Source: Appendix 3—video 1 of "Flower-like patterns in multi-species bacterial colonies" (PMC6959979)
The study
The authors grow colonies from mixtures of motile and non-motile bacteria on soft nutrient agar, film them as they grow, and test how differences in motility affect the colony.

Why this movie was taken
Here both strains are Acinetobacter baylyi. The motile strain moves by twitching and lacks the type VI secretion system (T6SS−); the non-motile strain (pilTU−) lacks genes needed for twitching. The strains do not kill each other. They were mixed at an initial density ratio of 1:10 (motile:non-motile) on 0.75% LB agar. Red is fluorescence of the motile strain; dark regions within the colony are the non-motile strain, which has no fluorescent marker. Single panel: part of the colony is at the left, with agar to the right. The printed clock runs from 300 to 1080 min, probably counted from inoculation. The scale and frame interval are not given.

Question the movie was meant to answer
How are the two strains distributed in the colony, and what shape does its edge take, over time?

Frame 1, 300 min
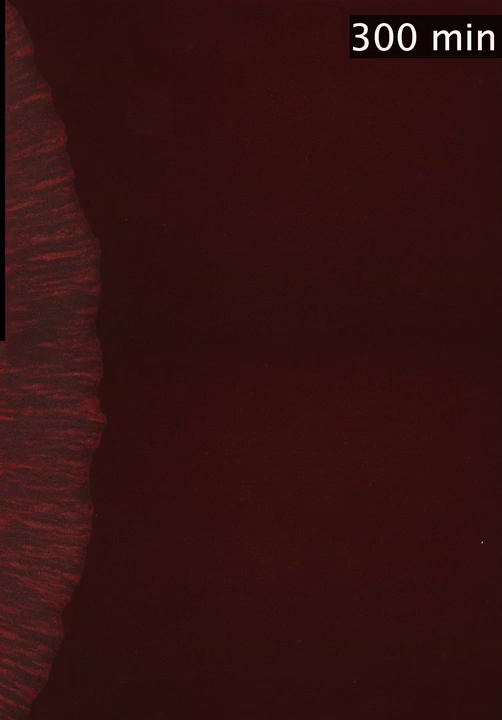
Two strains of Acinetobacter baylyi are sharing one colony that spreads over soft nutrient agar. The motile strain twitches: in twitching bacteria generally, type IV pili extend, grip a surface or neighbour, and are pulled back by retraction motors such as PilT. The pilTU− partner lacks these motors, so it can advance only by growing and dividing, or by being pushed or carried along by motile cells. Because the strains do not kill each other, the mixture probes how a motility difference alone sorts cells and shapes the expanding front, with non-motile cells starting in tenfold excess.

By 300 min the colony is already well established and the strains are partly sorted. Motile cells, reported by their fluorescence, form many fine streaks running outward, roughly perpendicular to the edge, separated by darker stretches richer in non-motile cells. This alignment suggests that both strains have been carried outward together, stretching small patches along the direction of expansion, though growth of separate lineages at the front could also contribute. The front is still a broad, continuous arc with only shallow bumps, so neither strain has clearly broken ahead. The agar beyond shows no visible colonisation, leaving fresh territory and nutrients for the front to enter.

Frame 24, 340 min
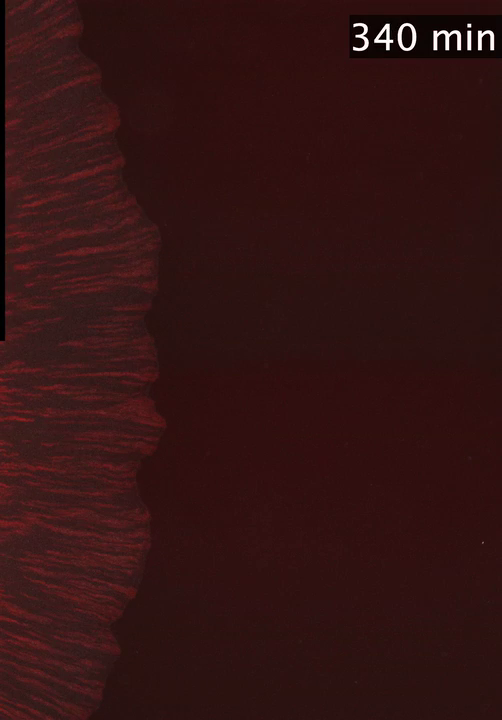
The whole visible colony is sliding onto fresh agar, but no longer evenly: shallow bumps present at 300 min have become distinct lobes, with notches deepening between them. The advance is already slowing, as the second 20 min adds about 15% less new area than the first, while the strongest lobe pulls further ahead of its neighbouring notch. On average, bulges carry more motile fluorescence at their edge than notches do, so twitching cells probably drive faster local expansion where they reach the edge, and patches rich in pilTU− cells probably lag.

The match is not perfect. Thin motile streaks run right to the base of the deepest notch, between darker pockets on its two sides, and some bulges keep a thin, dim rim, perhaps non-motile cells pushed to the edge or simply a thin cell layer. Fluorescent streaks and the dark stretches between them shift outward equally, almost as fast as the front near the rim and more slowly farther back, which supports the idea that both strains travel outward together. Killing need not be invoked; motility and growth could suffice.

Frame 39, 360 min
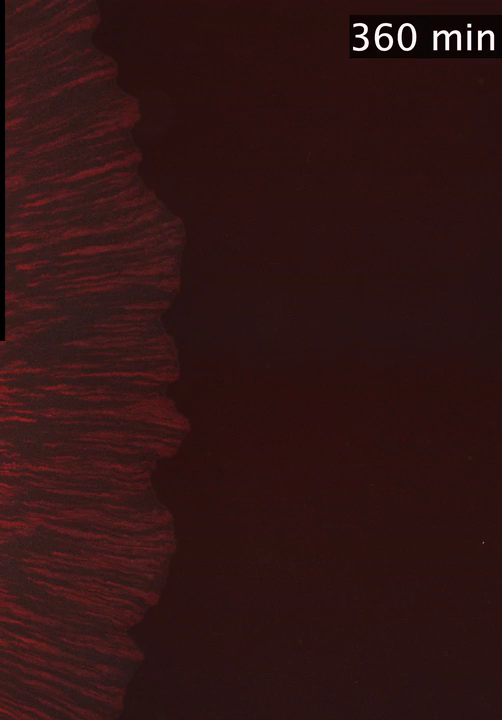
The colony's lobes are outrunning the notches because local speed differs along the front: the strongest lobe and its large neighbours gain roughly half as much ground again as the deepest notches. The notches still advance, so cells there are slowed rather than stopped.

Motile cells fill much of the strongest lobe, with dense fluorescence at its tip and on the shoulder overhanging the adjacent notch. Thin motile streaks also reach that notch's base, but a dark strand on one side and a broad dark pocket on the other hem them in. The notch therefore does not lag for want of twitching cells at its edge; pilTU− neighbours probably hold it back. Dark strands run inside the lobe too, so pilTU− cells are probably being carried along.

The outward flow fades with depth: cells near the rim move about three-quarters as fast as the front, those well behind it about a third as fast, and the deepest visible streaks hardly at all. This refines the earlier stretching idea, because faster movement near the edge draws small patches out into streaks. Individual cells could still move unseen.

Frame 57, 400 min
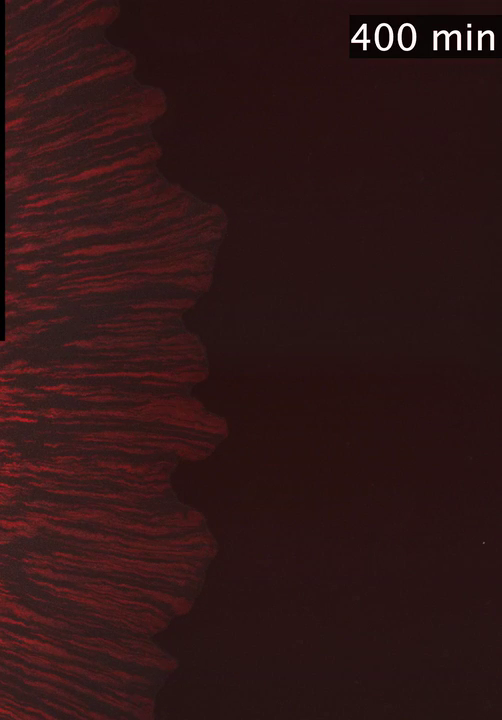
The colony's front is breaking up further into lobes even as it slows: over these 40 min the large lobes advance about twice as far as the deepest notches, up from about one and a half times, although their own speed has dropped by about a fifth since the previous interval. One broad lobe has drawn level with the formerly leading narrow one, so lobes of different widths extend at similar speeds.

Motile cells fill most lobe tips and shoulders, but the tip of the upper broad lobe stays dim, while thin motile streaks still reach the base of the deepest notch between dark pockets. Probably, twitching cells drive the lobes while the pilTU− cells accumulated beside the notch hold it back; poorer nutrient access between neighbouring lobes could add to the lag.

In the broad lobes, streaks fan slightly toward the flanks, suggesting that cells spread sideways as well as outward. Dark strands lengthen alongside them, consistent with pilTU− cells being carried along. The older interior pattern, which still crept outward at 360 min, is now nearly fixed.

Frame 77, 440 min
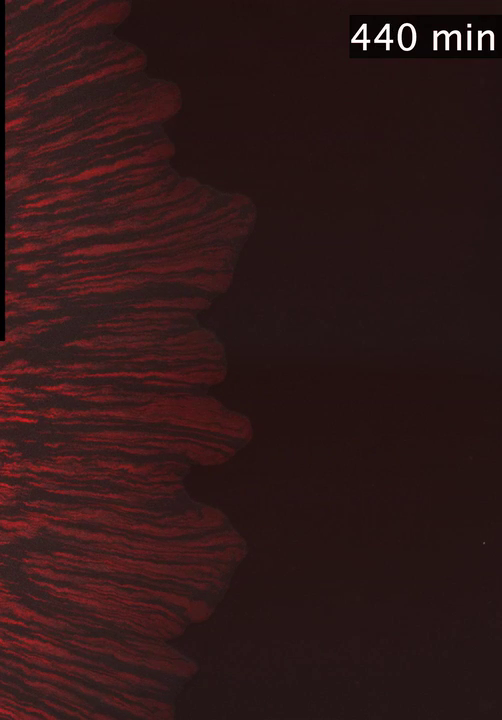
The colony's whole front is slowing, with the large lobes gaining about a third less ground than in the previous 40 min. They still run at roughly twice the rate of the deepest notches, so the ratio of speeds holds while the absolute gap shrinks. The two broad lobes now advance slightly faster than the narrow one, although that narrow lobe is more densely filled with motile fluorescence. Smaller lobes above the upper broad one, some also rich in motile cells, gain little more ground than the notches. This tempers the earlier link: motile cells at the edge probably promote expansion, but their local density alone does not set its speed. Smaller lobes may have less access to fresh agar, or too few motile cells behind them to sustain the push.

A compact patch of motile cells on the lower broad lobe's flank stays near the edge as the edge moves outward. Its cells are probably being carried, or the patch is renewed by growth. Dark strands keep lengthening right up to the lobe's dimmer rim, consistent with pilTU− cells still hitchhiking outward.

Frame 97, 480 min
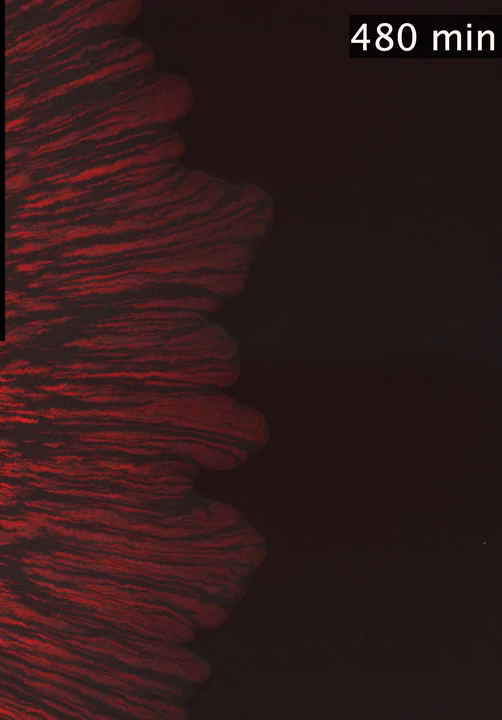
The colony's lobes are now spreading sideways as well as outward, beginning to enclose the lagging notches. The leading lobes still gain about twice the ground of the deepest notch, but their lead grows only about half as fast as in the previous 40 min, because the whole front is slowing. Meanwhile, the lower broad lobe's shoulder and the narrow lobe's underside bulge toward each other, narrowing the notch mouth. The cleft above the narrow lobe is also tightening. Such crowding probably limits fresh agar for the trapped cells, adding to any drag from pilTU− cells.

On the lower broad lobe, motile cells form an enlarging patch on the shoulder beside the deep notch, while the flank patch followed earlier swells into a rounded bump at the edge. Passive transport alone would not readily explain that swelling; growth, arriving twitching cells, or both probably enlarge these patches and push the edge locally. Darker strands still lengthen between the fluorescent streaks, consistent with pilTU− cells moving outward with the lobe.

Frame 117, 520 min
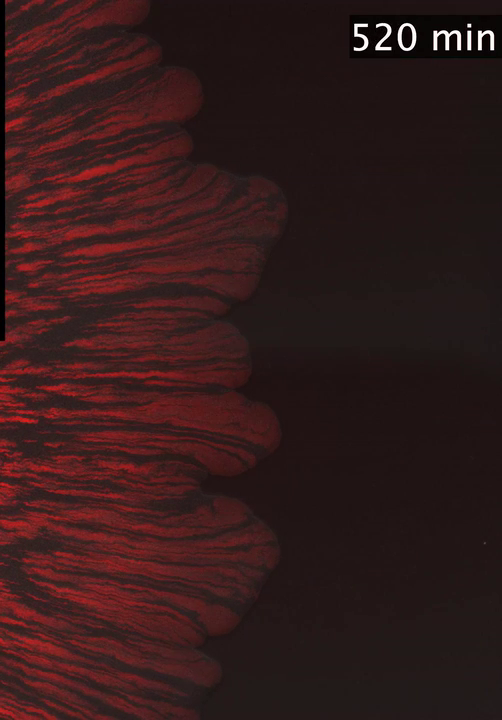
The colony's lobes are closing the narrow gaps between them, while their tips keep their lead over the deepest notch. The broad lobes gain about one and a half times the ground of that notch, less than the twofold difference seen before, and the notch mouth narrows markedly as the flanks above and below swell toward each other.

The shallower cleft above the narrow lobe behaves differently: its base moves outward about as far as the neighbouring tips, probably because the two flanks are meeting and zipping it shut. A dark seam remains behind it, suggesting that some pilTU− strands are caught between merging lobes as well as carried within them.

In the narrow lobe, dark strands bend toward the underside and lengthen with the swelling flank. Cells are therefore probably displaced roughly perpendicular to the local edge, by twitching and growth together. At the deep notch, the dark patch lies right beside the enlarging motile shoulder, consistent with non-motile cells being left behind in sheltered edges.

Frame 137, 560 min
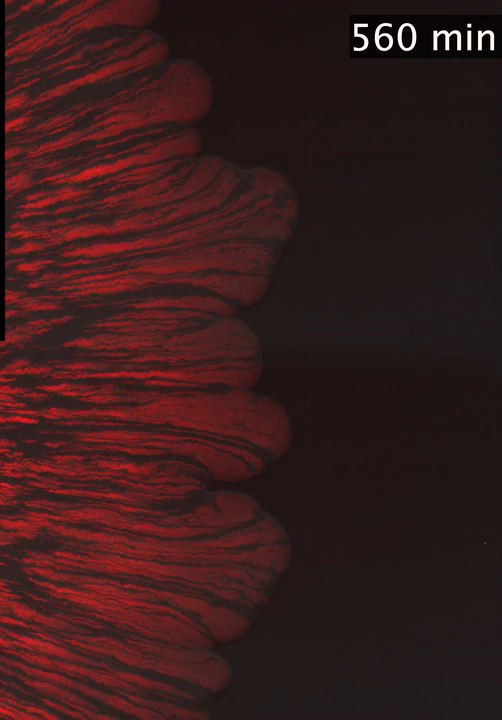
The colony's lobes are sealing the deep notch between them mainly by sideways spread. The underside of the narrow lobe and the facing shoulder of the lower broad lobe have roughly halved the remaining gap, while the notch base creeps outward. Much of that creep is probably the flanks meeting, rather than recovery of the lagging cells. A dark wedge remains at the base beside the shoulder's growing motile patch, so pilTU− cells are probably being buried there, as in the shallower seams.

The main lobe tips now advance at nearly equal speed despite their different widths and motile fluorescence, further supporting the view that local motile density alone does not set tip speed. Some small lobes near the top still gain less, perhaps because larger neighbours crowd them.

Dark strands lengthen with the curving flanks and reach the rim, consistent with continued hitchhiking. The brightening across the whole colony could reflect exposure, so it does not establish a rise in motile cells.

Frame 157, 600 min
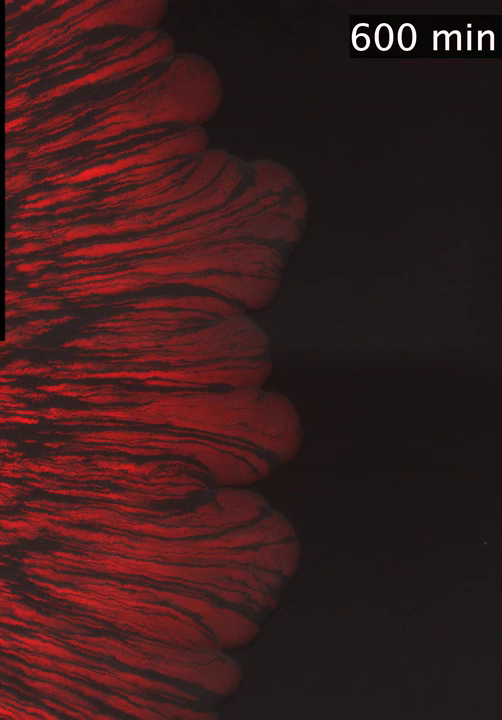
The colony's two facing flanks have almost closed the deep notch, reducing its outer part to a hairline slit. The narrow lobe's underside has come down nearly onto the lower lobe's shoulder, while the notch base has crept outward less than the tips. The dark wedge stays behind at the base, and a short dark spur persists in the motile shoulder patch. Its pilTU− cells are therefore probably losing access to open agar because motile-rich flanks grow around them, without any killing.

Elsewhere, the large tips and most smaller lobes advance by similar amounts, with one small lobe near the top still lagging. This weakens the earlier suggestion that crowding generally slows small lobes.

Dark strands lengthen with the broad lobes and, in places, widen toward the rim, notably at the upper lobe's shoulder indentation and the lower lobe's outer flank. Non-motile cells that reach the edge probably still grow there on fresh nutrients, so being carried outward gives some of them a place at the front.

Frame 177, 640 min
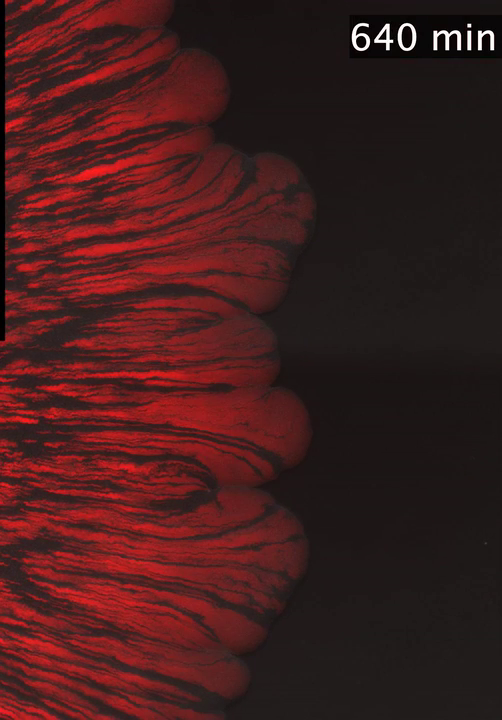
The two facing flanks have now met along most of the former slit, so the colony has sealed off the deep notch. Fluorescent motile cells lie on both sides of the faint contact line, and the open cleft now begins about halfway between the old base and the lobe tips. The dark wedge and spur remain at the old base without following the new edge. Their pilTU− cells are now enclosed by motile-rich flanks and have probably lost direct access to fresh agar, although nutrients could still diffuse from below. No broad dark strand follows the outer seam, so few pilTU− cells seem to have been carried out along this route.

The large tips and several smaller lobes advance by nearly equal amounts, while a few edges near the top still lag. On the upper broad lobe's shoulder, an indentation persists where a dark patch reaches the rim, with a bulge on either side; it moves outward only slightly less than they do. pilTU− cells may be slowing the edge there and starting a new notch by the same local drag.

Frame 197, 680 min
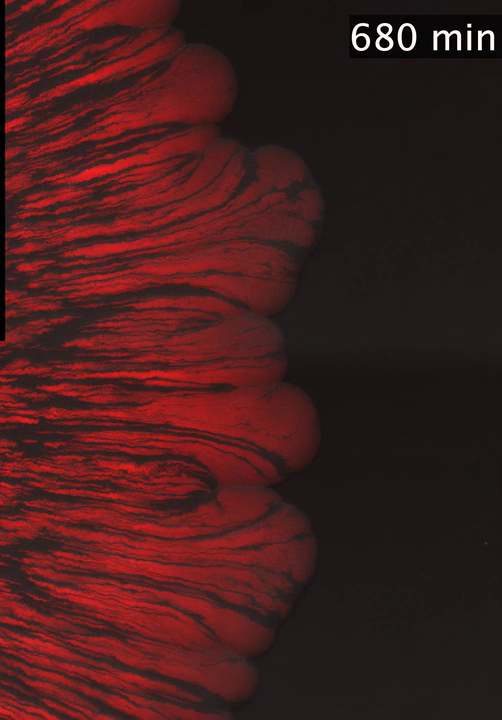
The colony is still zipping up the seam between the narrow lobe and the lower broad lobe. The open cleft's inner end moves outward slightly faster than the lobe tips, as motile-rich flanks meet farther along the contact line. The dark wedge and spur stay at the old base, so the pilTU− cells there remain buried rather than being drawn out along the seam.

Dark strands curving through the narrow lobe now end beside the closing cleft's mouth. Their pilTU− cells reached the edge, but on a flank rather than a tip, so further closure could cut them off too. Being carried outward probably gives lasting access to fresh agar only where a strand meets an exposed edge.

The large tips and most smaller lobes again gain similar ground. On the upper broad lobe's shoulder, the dark indentation moves outward almost as far as its neighbours, which weakens the earlier idea that pilTU− cells there are starting a new deep notch; their drag looks slight.

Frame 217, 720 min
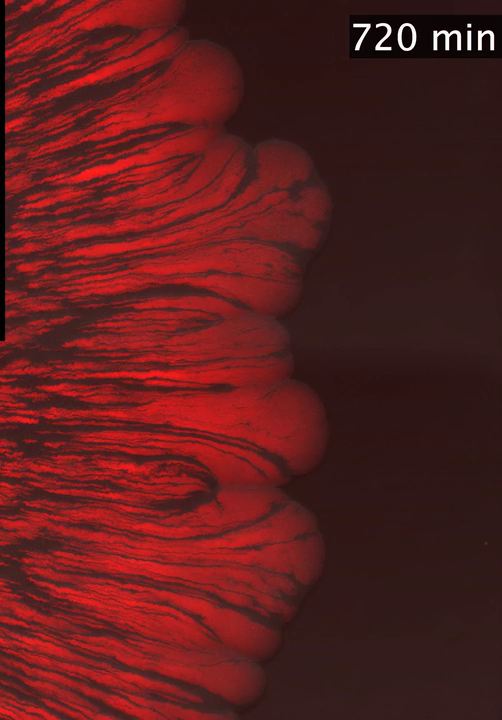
The colony's front keeps its lobes in place as it grows outward, at about the same pace as in the previous 40 min. The large tips, most smaller lobes and the shallow indentations gain nearly equal ground, and no new deep notch opens. Dark strands reaching the upper broad lobe's shoulder and the lower lobe's outer flank still meet the edge as it moves. Here, motile neighbours probably carry pilTU− cells outward almost as fast as the front travels, with growth at the edge helping to maintain the strands.

The cleft between the narrow and lower broad lobes still moves out at least as fast as the tips, so its motile-rich flanks go on zipping together. The strands ending beside its mouth have not been sealed in yet. Behind it, the old dark wedge and spur barely move, so their pilTU− cells remain buried.

The agar brightened along with the colony, so this does not indicate more motile cells.

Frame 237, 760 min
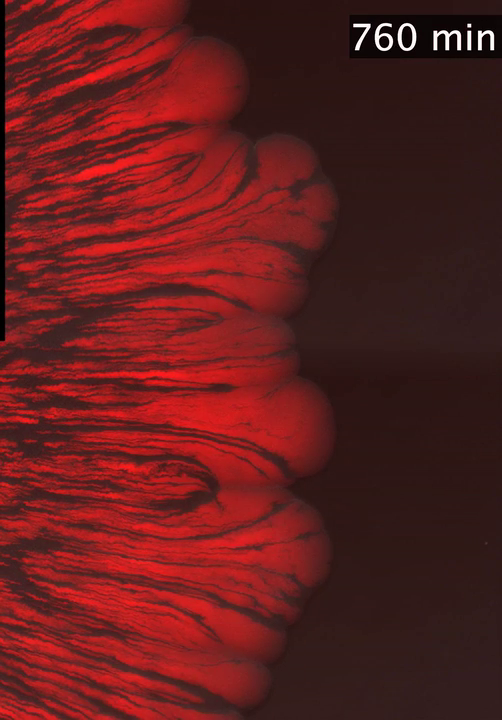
The colony keeps expanding with its lobe pattern intact. Large tips and most smaller lobes gain similar small increments, so a fairly uniform edge speed preserves the scalloped outline. The notch below the uppermost small lobe lags slightly, and no new deep notch opens.

Fresh territory is being added mainly in the outermost zone. Dark patches inside the upper broad lobe and the old wedge and spur barely shift, while the rim beyond them moves outward. This tempers the 720-min idea that pilTU− cells are carried almost as fast as the front: motile cells probably carry those near the rim, and cells farther back are largely left in place.

Between the narrow and lower broad lobes, the cleft moves slightly outward, while the dark strands ending beside its mouth advance less. Motile-rich flanks may be starting to cut off these pilTU− cells, but the strands still lie too close to the edge to be sure.

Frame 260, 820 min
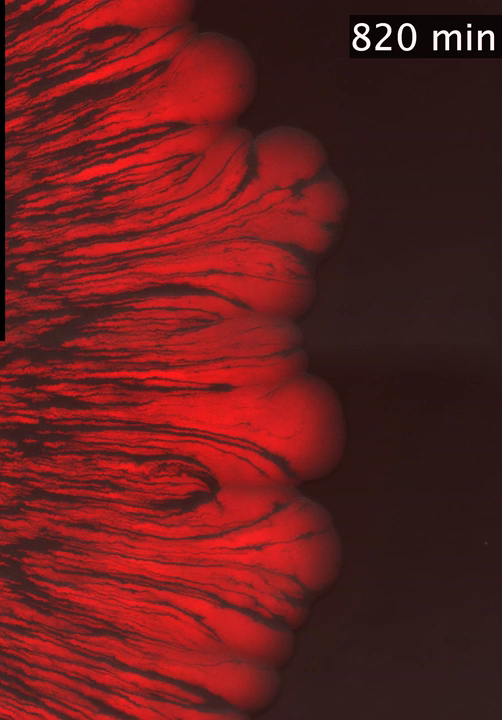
The colony is still expanding by adding material at its outer rim, a little more slowly than before, and the front remains scalloped. The narrow and lower broad lobes gain about 1.4 times the ground of the recessed small lobes between the larger ones. Dark patches inside the lobes, the old wedge and spur, and most streaks hardly shift, so growth and twitching that push the edge are probably confined to a band near the rim.

On the upper broad lobe, a shallow dent at the tip deepens where a dark patch lies close behind the rim, so one tip is starting to become two bumps. A local pocket of pilTU− cells probably drags on the edge there, although fanning of motile cells to either side could split the tip too.

In the lower broad lobe, a thin dark strand lengthens with the edge, tapering as it goes, so a few pilTU− cells are probably still being carried to the front. The narrow lobe's tip advances as almost pure motile fluorescence, dimmer at the rim, probably where the cell layer is thinner. At the cleft, the mouth moves outward with the tips, but the dark strands beside it still reach or nearly reach the edge. Their sealing-in, suspected at 760 min, therefore remains unproven.

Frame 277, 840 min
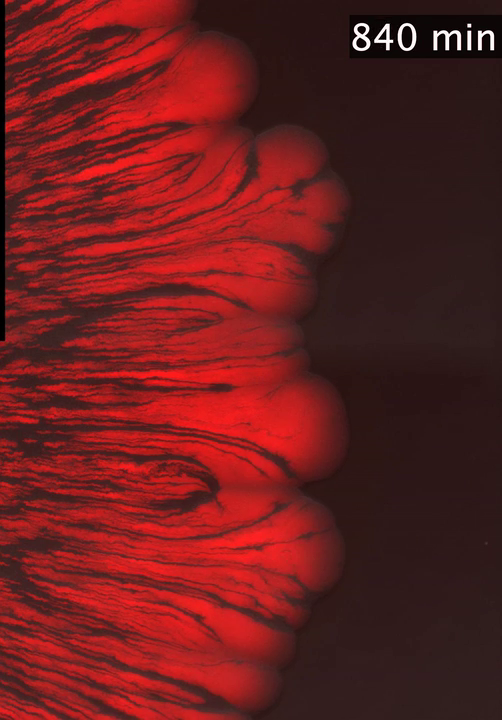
The colony is still expanding slowly, with its front moving onto fresh agar by another thin increment. All the lobes gain so little ground in these 20 min that differences between them are hard to judge. The scalloped outline persists, and the dent in the upper broad lobe's tip stays.

Behind the rim, the streaks, the dark wedge and its spur hold their places. In the lower broad lobe, the thin dark strand lengthens about as far as the edge moves, so its outermost pilTU− cells are probably still keeping up, while the thicker part of the strand stays put. Beside the cleft, the narrow lobe's dark strands hardly move and still end close to the edge, so those pilTU− cells have neither clearly been sealed in nor kept pace with the tip.

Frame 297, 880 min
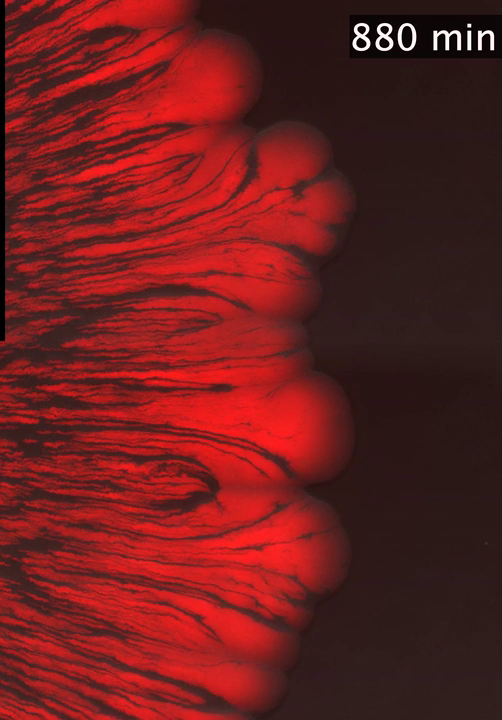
The colony is still adding a thin band of cells at its rim, while the pattern behind stays almost frozen. The large lobe tips gain slightly more ground than the recessed small lobes between the upper broad lobe and the narrow lobe, so the scallops deepen a little. These small lobes may reach less fresh agar between their larger neighbours, but the difference is only slight.

At the cleft between the narrow and lower broad lobes, the inner end shifts slightly outward while the ends of the narrow lobe's dark strands stay put. A little more motile fluorescence now separates them from open agar, favouring gradual burial of these pilTU− cells, although the gap is still small. In the lower broad lobe, the thick part of the thin strand holds its place while its fading tail still tapers almost to the rim. Twitching and growth near the rim are probably extending the lobes, drawing few non-motile cells along.

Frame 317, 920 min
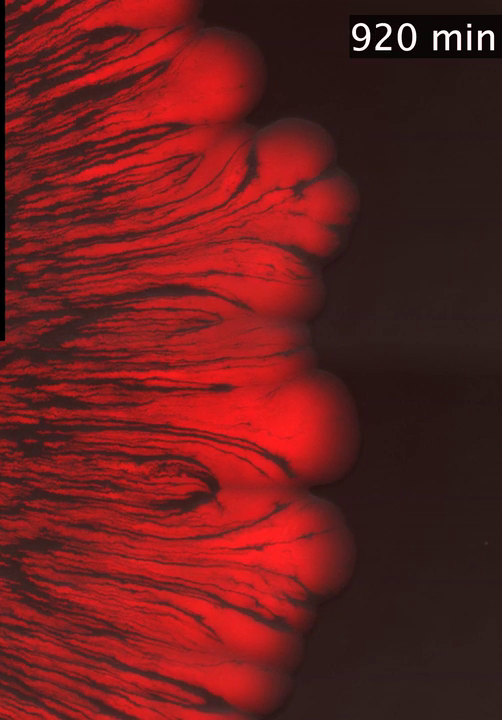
The colony is still creeping onto fresh agar, slightly more slowly than before. The narrow lobe and the lower broad lobe gain the widest bands of new ground, and the recessed small lobes gain less, so the slight deepening of the scallops seen at 880 min continues. The dent in the upper broad lobe's tip also deepens a little, beside the dark patch behind it. Lobes that reach more open agar probably keep a small speed advantage.

The new ground appears mostly as a dim rim ahead of the bright motile fluorescence, while streaks and dark patches behind hold their places. This rim is probably a thin layer of motile cells, although unlabelled pilTU− cells could contribute.

Between the narrow and lower broad lobes, the cleft's inner end again shifts slightly outward, but the narrow lobe's dark strands do not follow. The motile-rich gap ahead of them widens a little, strengthening the case that these pilTU− cells are being buried as the flanks join beyond them.

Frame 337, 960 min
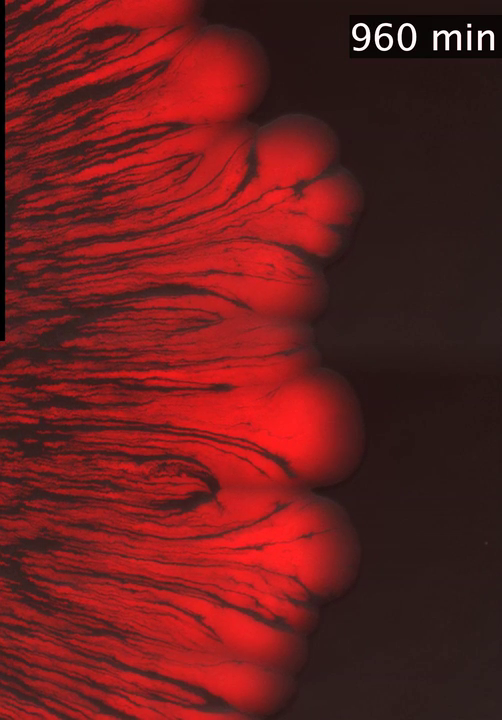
The colony is still extending at its rim and leaving the interior almost untouched. The narrow and lower broad lobes again gain somewhat more ground than the recessed small lobes, so the scallops continue to deepen slightly as they are carried outward.

Between the narrow and lower broad lobes, motile-rich flanks join a little farther out, while the narrow lobe's dark strands and the older wedge and spur hold position. The band of fluorescence ahead of those strands widens again, so burial of their pilTU− cells now looks likely.

On the upper broad lobe, the dent at the tip moves outward slightly less than the bumps beside it and so deepens a little, although the dark patch behind it does not move. Some pilTU− cells may still lie between that patch and the rim and slow the edge, but once a dent exists, two bumps fanning away from it could also deepen it. Cells near the rim, with access to fresh nutrients, probably drive the advance.

